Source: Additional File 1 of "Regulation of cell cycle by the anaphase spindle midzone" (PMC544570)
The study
The authors use a fine glass fiber to cut dividing NRK-52E cells (normal rat kidney epithelial cells, in culture at 37°C) in two at chosen stages of division. They then film the two pieces for a long time to test whether the spindle midzone (the microtubule bundles and associated proteins between the separated chromosomes) or the later midbody has any role beyond cell division itself.

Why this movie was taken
It is the example of a cut made at early anaphase, once the sister chromosomes have fully separated, placed so that only one of the two daughter cells keeps the midzone. No drug treatment is mentioned for this movie. It is a single grey-scale transmitted-light view (apparently phase contrast) with no fluorescent marker; neighbouring cells were not cut. In the related figure the daughter with the midzone is the upper one; that this movie shows the same cell is likely but not stated. Frame interval and scale are not given, and no clock or scale bar is visible in the first and last frames.

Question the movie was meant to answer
How do the daughter cells with and without the midzone behave after the cut, in shape and in their later cell cycle, and do they differ?

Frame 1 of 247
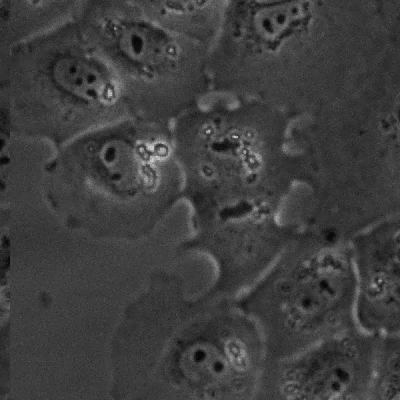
The central cell is in anaphase: its sister chromatids have parted into two compact, roughly parallel plates, seen as dense bars because condensed chromatin retards light. No nuclear envelope is visible around either set, whereas the uncut neighbours are in interphase, with smooth-edged nuclei and dark nucleoli.

Between the plates should lie the midzone, antiparallel microtubule bundles that cannot be resolved here. In animal cells generally, its proteins, including the chromosomal passenger complex and centralspindlin, help activate RhoA at the equator, so that actin and myosin II constrict a furrow; the bundles then compact into the midbody. The daughters normally respread, rebuild nuclei and enter G1.

The cut will leave the midzone with only one daughter, each keeping one chromosome set. Any difference in shape or later cycling could then reflect the midzone, although cytoplasm and membrane may also be shared unequally.

For now the cell appears undivided, with no clear furrow or cut between the plates. Smooth, bright-rimmed bays indent its outline. They are probably bare substrate left where the rounding cell pulled its edge back from its neighbours, because they are as featureless as the open substrate and those on the left open straight onto it. Refractile vesicles, possibly lipid droplets or endosomes, cluster mostly around the upper chromosomes, so the cytoplasm is already unevenly distributed.

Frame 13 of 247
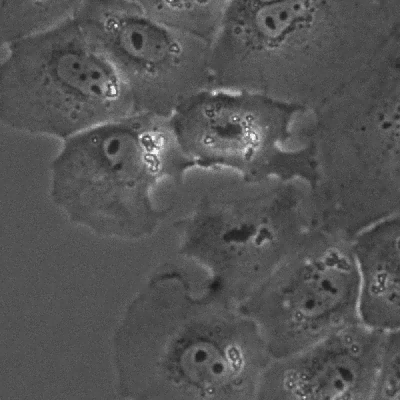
The cell has been cut into two pieces, each keeping one set of still-condensed chromosomes. The marked cut, at clock 00:00, passes closer to the lower plate, so the upper piece should hold the midzone, though its microtubules cannot be seen. The cut line divides the cell's outline almost evenly, the lower part covering about nine-tenths of the area of the upper, but most of the refractile vesicles go with the upper piece.

Both pieces appear to have survived: they retain cytoplasm and vesicles, probably because calcium entry triggered rapid membrane resealing, as in other wounded cells. The upper piece is compact with a sharp cut edge, whereas the lower one looks flatter with a fainter margin. This could reflect more cortical contraction in the upper piece, but the fiber's pull could also explain it. The chromosome sets now lie more than half as far apart again as before; this fits mechanical separation and recoil and need not be anaphase B.

The gap opened by the cut is as smooth as the bays around the cell, as expected if both are bare substrate. Several of those bays persist.

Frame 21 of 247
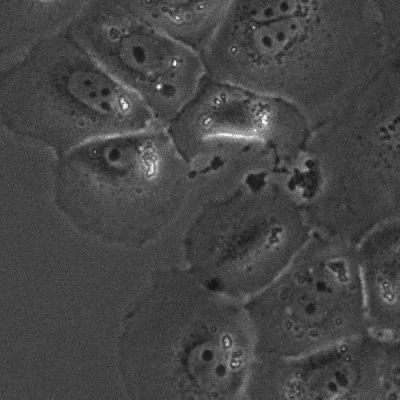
Both daughters are leaving mitosis, and at this stage they do so in step. The compact chromosome bars have become broader, paler, soft-edged patches in each piece, as expected when Cdk1 activity falls and chromatin decondenses. Nuclear envelopes are probably reassembling, but no clear nuclear rim or nucleoli are visible yet. Chromatin decondensation therefore starts without obvious dependence on which daughter kept the midzone.

The daughters and their uncut neighbours also respread, closing most of the bays between them and re-forming smooth, tight borders, probably through Rac-driven lamellipodia and renewed cadherin contacts. This supports the bare-substrate reading. The lower daughter has become a flat oval with a clearer margin, while the upper daughter keeps a thick body ending in a steep, bright ridge on its cut side. Local cortical contraction near the presumed midzone could hold that ridge, but uneven spreading could too. The dark clumps left in the cut zone are probably cytoplasmic remnants that did not reseal and shrank.

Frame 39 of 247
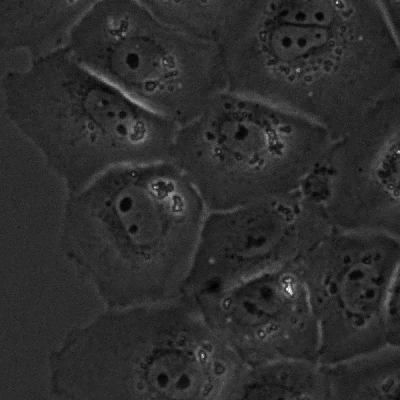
Both daughters have entered interphase: each now has an oval nucleus with dark nucleoli, so envelope reassembly has been followed by nucleolar rebuilding, presumably as rDNA transcription resumes after Cdk1 inactivation. The upper daughter's nucleus is rounder and more sharply outlined, while the lower one's is fainter, with clumped nucleoli. That could mean slower maturation, but cell thickness and optics could also explain it. Neither daughter is visibly blocked in rebuilding its nucleus, with or without the midzone.

The upper daughter's ridge swung, shortened to a small arc and then vanished as the cell flattened across the gap toward its sister. Whatever contractility held the edge was therefore temporary, perhaps late cytokinetic RhoA–myosin activity fading as adhesion and protrusion took over; simple delayed spreading remains possible.

The sisters now share a tight border, probably cadherin-based, and the cut zone is closed. Most remnants have disappeared from the gap, leaving one cluster at its edge, perhaps swept there by the spreading cells.

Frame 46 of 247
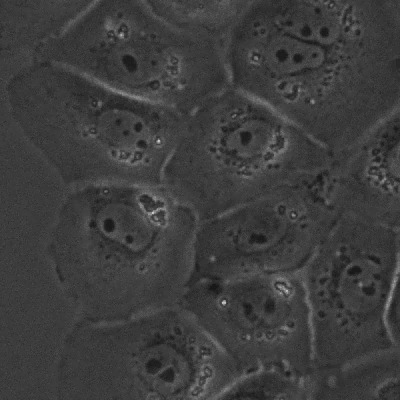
Both daughters remain in interphase, and the difference between their nuclei is narrowing. The midzone-free lower daughter now shows a clearer oval nuclear outline, though its nucleolar material is still an irregular clump beside one edge. This argues against a lasting defect in nuclear rebuilding. Slower maturation is still possible, as is a simple effect of the cell's thickness on contrast.

The upper daughter's vesicles have gathered from a looser scatter into a ring close around its nucleus, probably endosomes or lysosomes carried inward along the rebuilt interphase microtubules by dynein. The lower daughter has fewer vesicles, as expected because most already lay around the upper chromosomes before the cut. Its outline is somewhat smaller than its sister's, by about a fifth, but flat area does not measure volume.

The upper daughter also pushes modestly between its two neighbours on the side away from the remnants, while its border with its sister holds. Neither daughter rounds up or contracts, so the cut-edge contractility has not returned. The remnant cluster has loosened into an irregular streak, as expected of dead debris being jostled or broken down.

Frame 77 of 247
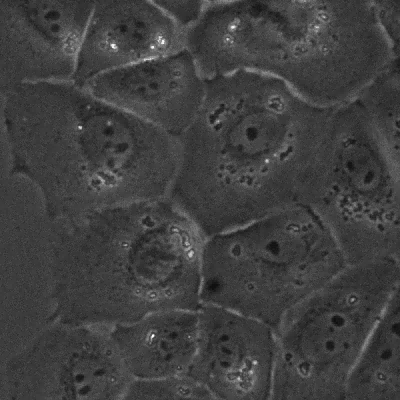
Both daughters remain in interphase, and the nuclear difference between them has largely gone. The midzone-free lower daughter's nucleolar clump has rounded into one compact, dark nucleolus inside a clear oval nucleus, much like its sister's. The earlier lag was therefore at most temporary, in this one pair.

Both cells also cover more substrate, probably through growth as well as spreading, and keep their shared border. The upper daughter's tight vesicle ring has opened into looser clusters, so that gathering was not lasting. The cut remnants are no longer distinct.

The uncut neighbours are cycling. Two have divided next to the daughters' group, one above and one below; another below divided earlier, and the neighbour on the right rounded up and came back as a small cell with soft, condensed chromatin, so it probably divided too. The neighbour to the left has lost its nucleoli and shows coarse chromatin, probably prophase. The binucleate cell is already in mitosis: both its nuclei have broken down and their chromosomes have condensed into one long, dense band. The culture thus supports division, but these cells were already in interphase at the cut. The daughters' quiet fits ordinary G1 or S progression as well as arrest.

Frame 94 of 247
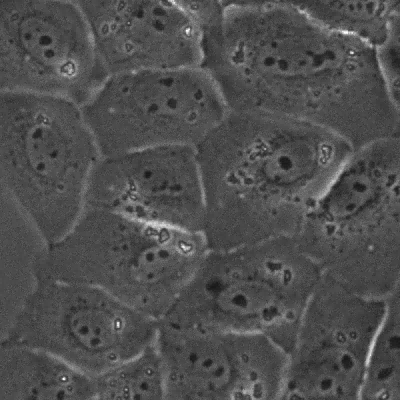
Neither cut daughter has entered mitosis: both keep an intact oval nucleus with a dark nucleolus and stay in contact along their shared border. With or without the midzone, they still behave alike.

Both left-hand neighbours have meanwhile divided, confirming prophase in the lower one. Their edges retracted as they rounded, exposing bare substrate. The lower pair separated first, while the upper pair was still partly rounded and refractile. All four cells then respread quickly, closing most of the gap, and rebuilt nucleoli more slowly. The formerly binucleate cell has probably divided as well: its long chromosome band gives way to a softer chromatin patch behind a new bright border, and then to several nucleoli in one elongated nuclear region. Its other product would lie outside the field. If so, the two old nuclei pooled their chromosomes on one spindle.

The sheet has rearranged around these new cells, and the lower daughter is now stretched sideways. The upper daughter has gathered its vesicles mainly beside its nucleus and formed a thick edge against its right neighbour. Crowding or local contraction could explain that edge; it lies away from the old cut, so it is unlikely to be a midzone effect.

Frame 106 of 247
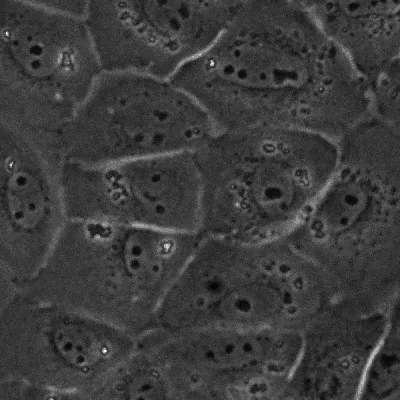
Both cut daughters are still in interphase, each with an intact nucleus and a dark nucleolus, so the midzone still makes no visible difference to cycling.

Their shapes now differ more. The lower daughter changes little, while the upper one becomes more compact: its steep edge against the right neighbour persists, then bows outward and comes to curve round to the end of the sisters' shared border. Its vesicle mass splits into smaller groups around the nucleus. Cortical actomyosin tension, crowding or overlap with the neighbour could each steepen that edge. Because it now reaches the old cut side, position alone no longer excludes a midzone effect, but uncut cells form similar bright borders, so an ordinary junctional cause is more likely.

The recently divided left-hand neighbours stay in interphase as their borders straighten. In the smallest, nucleolar pieces resolve into two main bodies, probably by fusion. The formerly binucleate cell shows one continuous nuclear outline, suggesting a single rebuilt nucleus, though overlapping nuclei remain possible.

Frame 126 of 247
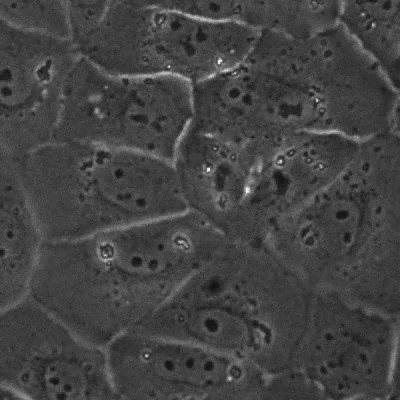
The daughter presumed to hold the midzone completes a full cell cycle and divides, while its sister stays in interphase. This is the first clear split in their cycling. The upper daughter's vesicles circle its nucleus, and its nucleolus becomes irregular and paler, as expected in prophase when rising Cdk1 activity shuts down rDNA transcription and condenses chromatin. The nuclear outline then vanishes, marking envelope breakdown; the chromosomes briefly line up as one plate, and then two compact masses lie apart, with vesicles shared between the halves. A bright ridge between them is probably the furrow, driven by actomyosin above a new midzone, though complete separation is not yet shown.

The earlier compaction, which I put down to junctions, may partly have been premitotic rounding.

The lower daughter keeps its nuclear envelope and compact nucleolus. That fits a requirement for the midzone in cycling, but damage from the cut, an unequal share of cell contents or a simple delay could also explain it. Arrest is now excluded only for the upper daughter.

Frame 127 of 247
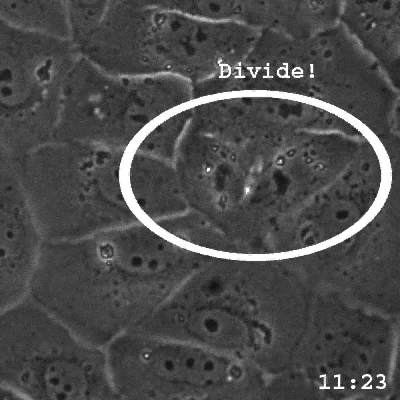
The cells have not changed since the previous note: this is the same moment, with the authors marking the upper daughter's division. The mark supports the reading that the dividing cell is a product of the cut, with its two dense chromosome masses on either side of the bright presumed furrow. Complete separation is still not shown.

The new information is the timing. The clock reads 11:23 since the cut, almost certainly hours and minutes, so the daughter presumed to hold the midzone has gone from one anaphase to the next chromosome separation in a little over eleven hours. That leaves little room for a long arrest, so the cut itself did not block its G1, S phase or mitotic entry.

The lower sister is still in interphase at the same age, with an intact nucleus and a compact nucleolus. Uncut sister cells of other cultured lines tend to have similar cycle lengths (PMC7018508), so a gap between these two is worth noting, but its length is not yet known and it shows a lag, not an arrest.

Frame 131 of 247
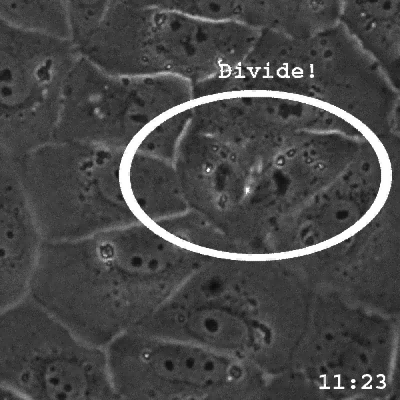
The cells have not changed: the clock still reads 11:23 and every vesicle and border is in the same place, so this is one held moment and no biological time has passed. The stillness therefore says nothing about the pace of division and should not be read as a stalled furrow or a mitotic arrest.

The upper daughter remains caught late in division, its two chromosome sets still condensed on either side of the presumed furrow, with no nuclear envelope visible around either. Cdk1 activity has probably begun to fall, as is known for anaphase in other cells, but chromatin decondensation is not yet evident. Whether the furrow completes, and whether the lower sister later enters mitosis, remain open until the recording resumes.

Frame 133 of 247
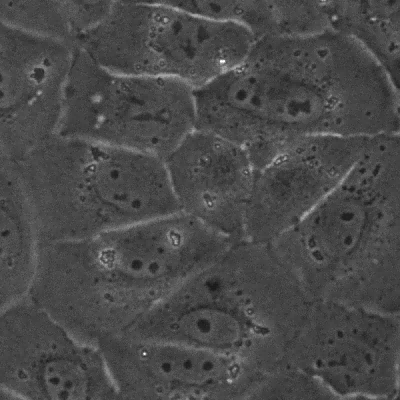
The upper daughter has completed its furrow and its two products are leaving mitosis, so the cell presumed to hold the midzone has now passed through a full cycle and a new cytokinesis. A thin border replaces the bright ridge and separates two cells, and each dense chromosome mass has faded into a broad, soft-edged patch without nucleoli. Falling Cdk1 activity would explain this decondensation, as after the first division. The new cells part in a notch at one end of their border, where they probably still adhere little. Final abscission and the new midbody cannot be seen. The right-hand product also meets its right neighbour along a sharp, steep ridge, probably from its own tension or respreading.

The lower sister stays in interphase, its nuclear outline clear, its nucleoplasm smooth and its single nucleolus dark and compact; the second dark spot above the nucleus lies outside it and is an optical mark fixed in the field. Its own border with the new cells stays thin and low. It still lags its sister, which does not yet prove arrest.

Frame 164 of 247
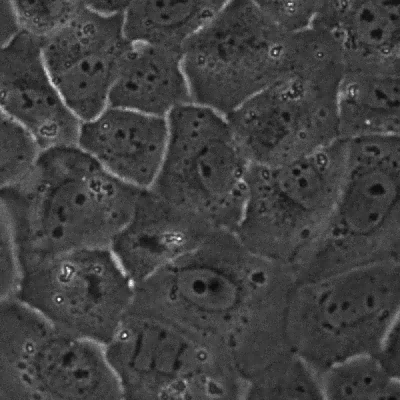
Both products of the upper daughter have re-entered interphase, so the lineage presumed to have inherited the midzone has now rebuilt nuclei twice. Their soft chromatin patches resolve into smooth-edged nuclei with new nucleoli, an elongated one in the product nearer the left-hand neighbours, probably because rDNA transcription resumes as Cdk1 activity falls. Their notch has closed as they respread.

The lower sister, just below them, keeps an intact nucleus with one dark nucleolus. Despite the crowding its nucleus can be followed without a break from the cut, so its identity is not in doubt. Its lag lengthens, but arrest is still unproven.

Other cells keep cycling. Above the products, the upper-left neighbour rounds and divides first; the large, formerly binucleate cell then aligns one long chromosome plate and separates it. Below and left, an uncut neighbour's nucleoli become irregular before two dense chromosome masses appear across a bright ridge, probably its furrow. Local conditions therefore permit mitosis right beside the quiet sister.

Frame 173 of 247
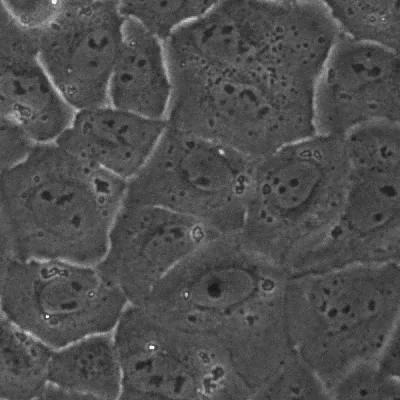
The lower sister still shows no sign of mitosis: its envelope stays intact, its nucleoplasm smooth and its single nucleolus compact. As the cell shifts, its nucleus slides under the fixed optical spot, so the nucleolus only seems to join a second dark body; no nucleolar fusion needs to be invoked. This fits continued interphase but cannot separate slow cycling from arrest. The two products of the upper daughter also stay in interphase above it, with clear nuclei and nucleoli.

The below-left neighbour completes division. Both products flatten and rebuild nuclei with nucleoli, and a border separates them. The cell beneath it then runs quickly from nucleolar loss through a chromosome plate to two masses across a bright furrow, leaving two small cells in which nucleoli are only beginning to return. Local conditions therefore still permit rapid mitosis.

The large uncut cell above behaves differently: the partial ridge between its new nuclei vanishes, and vesicles fill the shared space. Its furrow probably regressed, leaving it binucleate, though a flat, low-contrast border is possible.

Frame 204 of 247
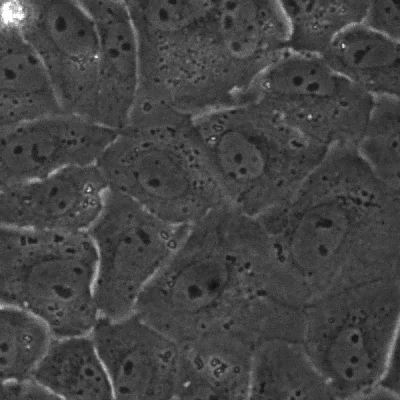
The lower sister remains in interphase, but division continues right beside it. The uncut cell just beneath it loses its nucleoli, turns granular as its envelope breaks down, and leaves two cells with a border between them, so neighbouring conditions do not explain the sister's delay. The sister's nuclear outline stays clear, and as its nucleus shifts, its nucleolus separates again from the spot that stays fixed in the field. Its lag continues, but arrest remains unproven.

Both products of the upper daughter also stay in interphase, each with an oval nucleus and dark nucleoli, and drift left above their aunt. The tissue rearranges as they go: cells above and to the right move left while those at the lower left barely shift, so this is probably crawling and junction exchange more than stage drift. Between them and the left-hand cells, a product of the below-left neighbour's division is squeezed into a wedge between steep borders, perhaps under cortical tension or crowding.

The large uncut cell now shows two well-outlined nuclei with rounded nucleoli and no visible border between them, strengthening the case for a regressed furrow. At the upper left, a refractile sphere turns granular, probably a dying cell.

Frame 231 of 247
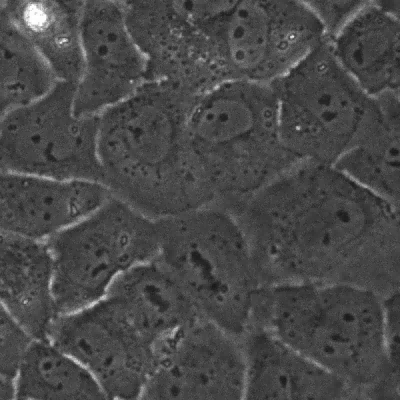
The lower, midzone-free sister enters mitosis and separates its chromosomes. Its nucleus stays intact at first. Its single nucleolus then gives way to coarse, granular chromatin, as expected in prophase; the nuclear outline disappears as the cell's borders steepen, and shortly afterwards two dense, roughly parallel masses lie on either side of where the nucleus was. The slow interphase and fast mitosis fit Cdk1's switch-like activation. No furrow is clear yet, so this is anaphase, not proven division.

The cell's nucleus can be followed without a break from the cut to this mitosis, so arrest is excluded and the midzone is not strictly required to re-enter mitosis. The delay is large, at least ten hours or so behind its sister if the frame interval held. Midzone loss could slow G1 or S, but so could injury from the cut, an unequal share of cell contents or chance.

Both products of the upper daughter stay in interphase above it, the left-hand one with an enlarging nucleus. The wedge-shaped cell, an uncut neighbour's product, stays in interphase with its borders repeatedly remodelled, and the large uncut cell remains apparently binucleate.

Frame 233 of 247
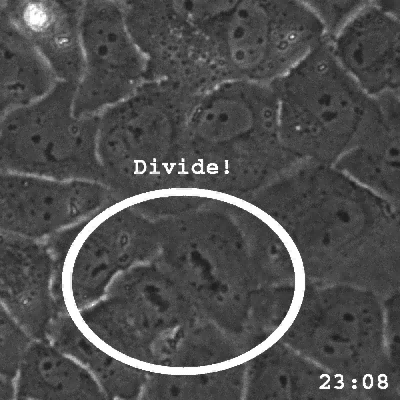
The cells have not changed since the previous note: this is one held moment, with the authors marking the division. The mark agrees with the continuous track of this nucleus back to the cut: the dividing cell is the midzone-free sister. Its two chromosome sets are well apart and still condensed, with no clear furrow between them, so chromosome separation is shown but cytokinesis is not.

The clock now gives the timing: 23:08 since the cut, against 11:23 for the sister, a lag of 11 h 45 min. The midzone-free daughter took about twice as long but was not permanently arrested, so neither the inherited midzone nor its midbody is strictly needed to re-enter mitosis. A second-generation product of the upper daughter is excluded, because both of its products are still in interphase above the marked cell. The cause of the delay is not shown. Small cells of other lines spend longer in G1 (PMC5876018), but the two halves covered similar areas after the cut, so size alone is not an obvious explanation.

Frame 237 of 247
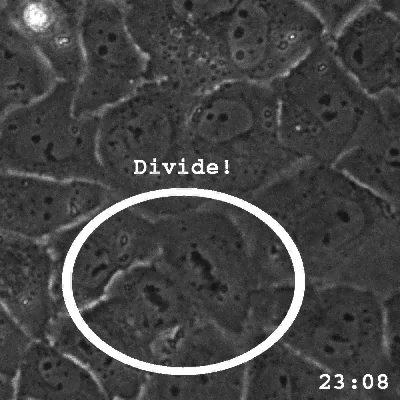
The cells have not changed: the clock still reads 23:08 and every border, vesicle and chromosome mass is in the same place, so this is the same held moment and no biological time has passed. The absence of a furrow between the two separated chromosome sets therefore cannot be read as a failed or stalled cytokinesis.

The marked cell, the midzone-free sister, remains caught in anaphase, with both sets still condensed and no nuclear envelope visible around either. Having separated its chromosomes, it has probably built a new spindle and satisfied the checkpoint that guards anaphase, so losing the first midzone seems not to have prevented a later one from forming, although its microtubules cannot be seen. Whether it now furrows and splits, as its sister did, stays open until the recording resumes.

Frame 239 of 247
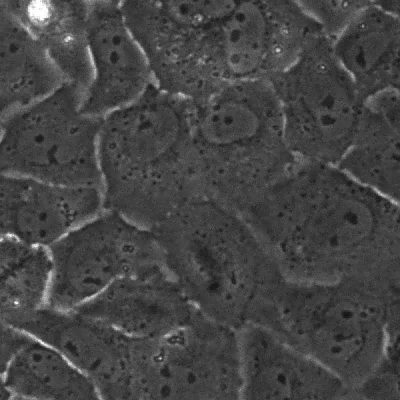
The marked cell, the midzone-free sister, now leaves mitosis and appears to have divided in two. Its dense chromosome masses have faded into broad, soft-edged patches, as expected when Cdk1 activity falls and chromatin decondenses. A faint, broken border with brighter segments now runs between them, so the furrow probably closed, though abscission cannot be seen. The product beside the wedge-shaped cell is small and narrow and its sister is larger, perhaps because neighbours constrain it or because the furrow was off-centre.

The daughter that lost its midzone could therefore later both separate chromosomes and complete a furrow, so it most likely built a working new midzone. Its long delay still has no settled cause.

The two products of the upper daughter, above, keep intact nuclei, as does the wedge-shaped uncut cell. At the left edge, another cell has steep, bright borders and a dark band across it, possibly a metaphase plate, so the surrounding sheet probably still supports mitosis.

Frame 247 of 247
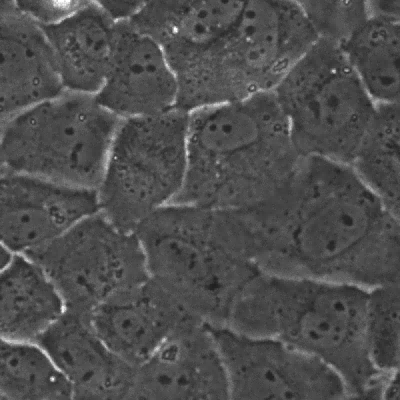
The midzone-free sister has produced two interphase daughters. The smaller product rebuilds a round nucleus with a central nucleolus first; the larger one's nuclear outline and nucleoli stay fainter. Both have respread between separate borders, so cytokinesis very probably succeeded. Both halves of the original cut have thus completed a full cycle and division: the midzone is not strictly required, although the cell lacking it took about twice as long, in this single pair and for no proven reason.

The lineage presumed to carry the midzone meanwhile starts its second round. In the left-hand product of the upper daughter, just above the marked pair, chromatin becomes coarse and nucleoli fade; finally the nuclear outline vanishes as its borders steepen, indicating prophase and probable envelope breakdown. This comes roughly 24 hours after the cut and 13 after its own birth if the frame interval held, a cycle close to its mother's. Its sister product, alongside, keeps a smooth nucleus with two nucleoli, so even uncut sisters in this sheet do not enter mitosis together.

The left-edge cell briefly shows a dense chromosome bar, then flattens without one, confirming mitosis. The wedge-shaped uncut cell broadens as its borders remodel and remains in interphase.

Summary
The fiber cut an anaphase cell in two at clock 00:00 (cut seen by frame 13). The upper piece presumably kept the midzone, the microtubule bundles and signalling proteins that normally direct the furrow and become the midbody. Each piece kept one chromosome set and survived, so the membrane probably resealed quickly. Both then left mitosis together: chromatin decondensed (frame 21), nuclei and nucleoli returned (frame 39), and the cells respread into a shared border. Both looked like ordinary interphase cells by frame 77.

Their cycles then diverged. By 11:23 (frames 126–131, hours and minutes) the upper daughter had separated its chromosomes, and it formed two cells soon after (frame 133). The lower sister, whose nucleus can be followed without a break, stayed in interphase until it separated its chromosomes by 23:08 (frames 231–237) and then formed two interphase products (frames 239–247). By the last frames one product of the upper daughter was entering mitosis again. Uncut neighbours divided repeatedly, including one touching the quiet sister (frames 176–187), so local conditions supported mitosis. Both halves therefore probably rebuilt working spindles and furrows, presumably with new midzones, although microtubules cannot be seen.

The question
For this one pair, the movie answers it. In shape, both daughters respread; the presumed midzone daughter briefly held a thicker body and steep cut edge (frame 21), lost by frame 39. Its later compaction (frame 106) probably had junctional or premitotic causes. In cycling, both daughters divided: the midzone daughter at 11:23 and the midzone-free daughter at 23:08. The midzone is therefore dispensable for a later cycle and division, but the daughter without it took about twice as long.

The cause of that delay stays open. Uncut sisters of other lines usually have similar cycle lengths (PMC7018508), so a lag of 11 h 45 min is large. In the companion movie of a telophase cut, the caption gives the daughter without the midbody a lag of only 1 h 50 min (9 h 25 min against 7 h 35 min). Loss of midzone signals is one explanation, since post-abscission midbodies can stimulate proliferation in other cells (PMC6639393). Injury, chance or too little cytoplasm are others: small cells spend longer in G1 (PMC5876018), though here the halves covered similar areas soon after the cut. Midzone inheritance is itself inferred.

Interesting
1. The midzone-free daughter's nucleolar material stayed clumped after its sister's nucleus looked mature, then rounded into one nucleolus (frames 39–77). Slow rDNA reactivation or injury could cause this and foreshadow the long cycle. Confidence is low, because cell thickness affects contrast. Test: fluorescent nucleolar and S-phase reporters, with cuts that vary cytoplasmic share but not midzone inheritance.

2. The presumed midzone daughter's cut-edge ridge swung, shortened and vanished (frames 21–39). Midzone signals might sustain contraction at a cut edge that has no opposing furrow. The ridge's loss is clear; its cause is only a guess. Test: image a RhoA activity sensor and myosin II after cutting, with and without Rho-kinase inhibition.

3. A large uncut cell went from two nuclei to one and back to two. It pooled the chromosomes of both nuclei in one mitosis (frames 75–79) and rebuilt a single nucleus; at its next mitosis it separated one long plate, but its partial ridge disappeared and two nuclei seemed to share cytoplasm (frames 155–204). Furrow regression is fairly likely, perhaps because the cell was large and probably polyploid or its midbody failed to anchor, though a faint border could be missed. Test: a membrane marker with a centralspindlin reporter, following whether such cells cycle again.

